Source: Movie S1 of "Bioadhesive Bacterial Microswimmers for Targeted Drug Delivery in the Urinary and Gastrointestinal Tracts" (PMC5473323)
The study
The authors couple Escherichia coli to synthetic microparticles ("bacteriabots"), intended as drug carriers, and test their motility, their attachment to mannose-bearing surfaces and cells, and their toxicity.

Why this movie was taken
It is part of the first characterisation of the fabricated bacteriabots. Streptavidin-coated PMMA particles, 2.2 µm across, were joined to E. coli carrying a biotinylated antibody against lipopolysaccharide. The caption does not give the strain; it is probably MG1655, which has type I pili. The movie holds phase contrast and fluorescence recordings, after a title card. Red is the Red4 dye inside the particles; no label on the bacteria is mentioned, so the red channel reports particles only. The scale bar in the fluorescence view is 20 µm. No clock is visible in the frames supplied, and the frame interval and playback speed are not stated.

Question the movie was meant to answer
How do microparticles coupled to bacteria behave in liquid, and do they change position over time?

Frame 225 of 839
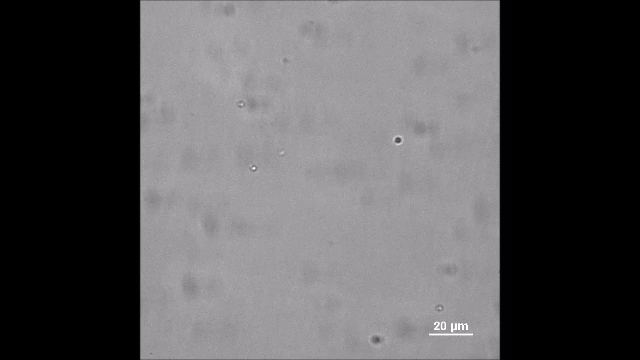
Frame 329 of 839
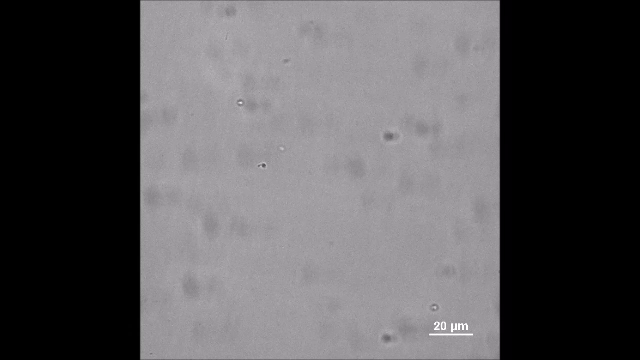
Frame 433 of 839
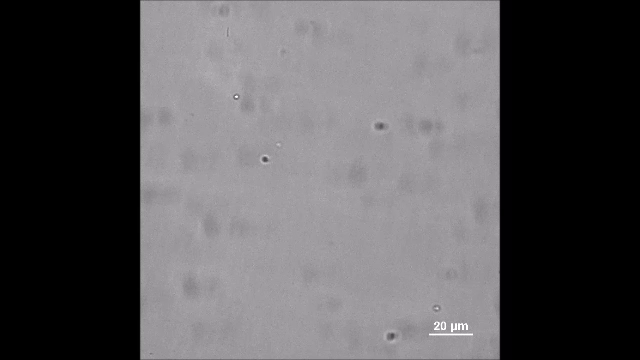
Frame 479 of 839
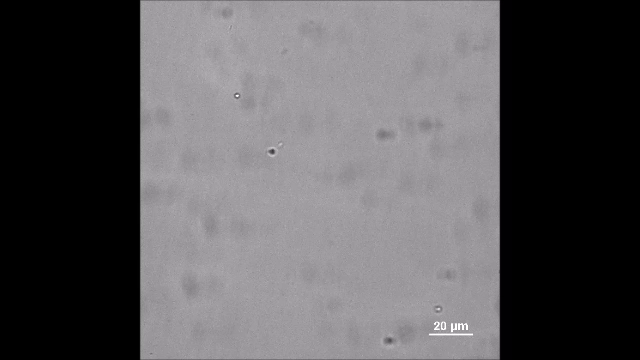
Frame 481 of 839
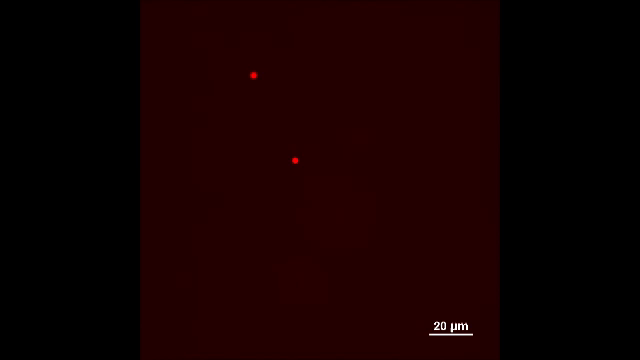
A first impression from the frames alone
Two different particles run out about 9 µm and come back along nearly the same line. Seen: the right-hand particle climbs about 9 µm with almost no sideways shift, then comes back down most of the way along the same line by 253. In another recording, the mobile Red4 particle runs out diagonally about 9-10 µm by about 510. It then passes back through intermediate positions close to the outbound line by 534-557, more slowly than it left. Established: an ordinary E. coli tumble gives a broad range of new headings, and free cells seldom retrace a run. Bundle flipping to the opposite pole, without body rotation, has been described for bacteria at obstacles. Inference: a particle on one pole could act as such an obstacle. Two opposed cells on one particle could also alternate, or a compliant tether (pili, polymer, debris) could pull the particle back. Two examples could be chance, and Brownian return is possible because the frame interval is unknown.

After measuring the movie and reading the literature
Bacteria-driven beads swim out and back
Two of seven tracked beads, one in each of two recordings, swam about 9–11 µm and then came back 7–10 µm close to the same line as seen from above; whether the attached bacteria tumbled or truly reversed cannot be told.

What cannot be tested here comes first: no label shows how many cells sit on a bead or where their flagella point, there is no clock, and the other movie has no free beads. One test also went against my preferred reading, given below.

Seen: 2 of 7 tracked beads, one in each recording, make one out-and-back trip. The phase-contrast bead on the right climbs 9.4 µm (159-205) and returns 7.2 µm by 253, never more than 0.84 µm from its outward track. The mobile Red4 bead runs 11.0 µm (489-509) and returns 9.9 µm by 553, on average 0.7 µm from its outward line, at under half the outward net rate. Neighbours do not share the movement and there is no cut. These two beads move persistently, unlike the other phase beads, so they are being driven. The phase bead is in its outward focus for about 5.2 of the 7.15 µm return and changes depth only at the end. Red4 depth is hard to judge, because its centre is saturated.

Is a special mechanism needed? Over all turns in both tracks, near-reversals (>170°) number 2 or 3 of 14-25, against about 1 expected (P 0.16-0.33): no demonstrated excess. But of turns that join two legs of at least 7 µm, 2 of 2 (2 of 4 at the coarsest setting) are near-reversals, where random headings give 2.5-7.7%, and such long reversals arise in about 1-6% of simulated tracks. These tests were chosen after the events were seen, the models fit imperfectly, and two events are few.

Untested inference: I put about 55% on a large tumble-like change of heading and 35% on a true push-pull reversal or opposed cells. A nub beside the phase bead at its turning point (frame 205) may be an attached cell or a passing one. A tether, diffusion or drift is unlikely.

The source paper gives speeds and plots trajectories with sharp turns (Fig. 2c,d); the passages read and supplement pages viewed mention no reversal. Nearest is PMC6023875: E. coli on the same kind of 2.2 µm PMMA bead mostly pull, with pushing soon ended by a tumble, while elongated cells stop and reverse. Bead swimmers most often reorient near 80° (PMC5604384). Free E. coli can back up when blocked (PMC7522084, PMC7326100). What is left as new is two long out-and-back runs in this movie, without a mechanism; it is a further case of known behaviour, and no wider claim about bacteriabots follows.

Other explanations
(a) True push-pull reversal on the bead, or two opposed cells alternating: about 35%. For: 2/2 long-leg turns near 180° in two recordings; slower return in Red4; Fig 2b SEM shows more than one cell at a particle; elongated cells on 2.2 µm beads stop and reverse. Against: no excess over all turns; normal cells reported to pull and tumble; events picked by eye; nothing labelled.
(b) Elastic tether: about 4%. Against: the beads range over 15 × 20 µm and 12.5 × 14.5 µm; the Red4 return is a roughly steady, paused pace rather than decaying recoil. A tether that formed and broke is not excluded.
(c) Brownian return: about 3%. Against: persistence; a Brownian walk with the phase bead's steps gives such a reversal in 0-0.25% of runs. This null was run only on the phase bead; for Red4 a fitted persistent walk gave 0.6%.
(d) Drift, flow or edited playback: about 2%. Against: no correlation with neighbours, different speeds out and back, no cut.

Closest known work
Nearest: PMC6023875 (opened by passages; Sci Rep 2018). Same: MG1655-derived E. coli on streptavidin 2.2 µm PMMA beads; normal cells mostly pull, pushing soon reversed by a tumble; elongated cells stop and reverse. Differs: Ag43 biotin display; clear reversal is reported for elongated cells. Left as new: at most two out-and-back runs with 7-11 µm legs on beads whose cells are unlabelled and of unknown length.
PMC5604384 (opened by passages): multi-bacteria bead swimmers in 3D, drastic reorientations, most probable angle near 80°; no retraced runs in passages read.
PMC7522084 (opened by passages): K-12 ATCC10798 swims forward and backward (peaks 70° and 151°); run-tumble E. coli reverse when blocked; free cells.
PMC7326100 (opened by passages): jammed E. coli reverse by moving the bundle; no bead.
PMC8291660 (abstract opening only): tumble angles skew small in free cells.

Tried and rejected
My first report leaned on the depth change and on the all-turns angle test; a check showed most of the phase return was in focus and that long-leg turns are enriched for reversals, so both were narrowed and the reversal rival raised. The first overlay used the nearly static Red4 bead by mistake (flA values) and was redone. A fluorescence tracking attempt failed on a threshold error. Persistent-walk (R 0.2%, Red4 0.6%) and simple run-tumble nulls (0.8-1.4% and 3.1-5.2%) also found the long reversals unusual, but a Gaussian walk lacks long straight runs and the run-tumble and two-state fits sat at the grid edge. Absolute timing not recovered. The doublet look of the defocused bead is shared with fixed blobs, so it was not read as two cells.

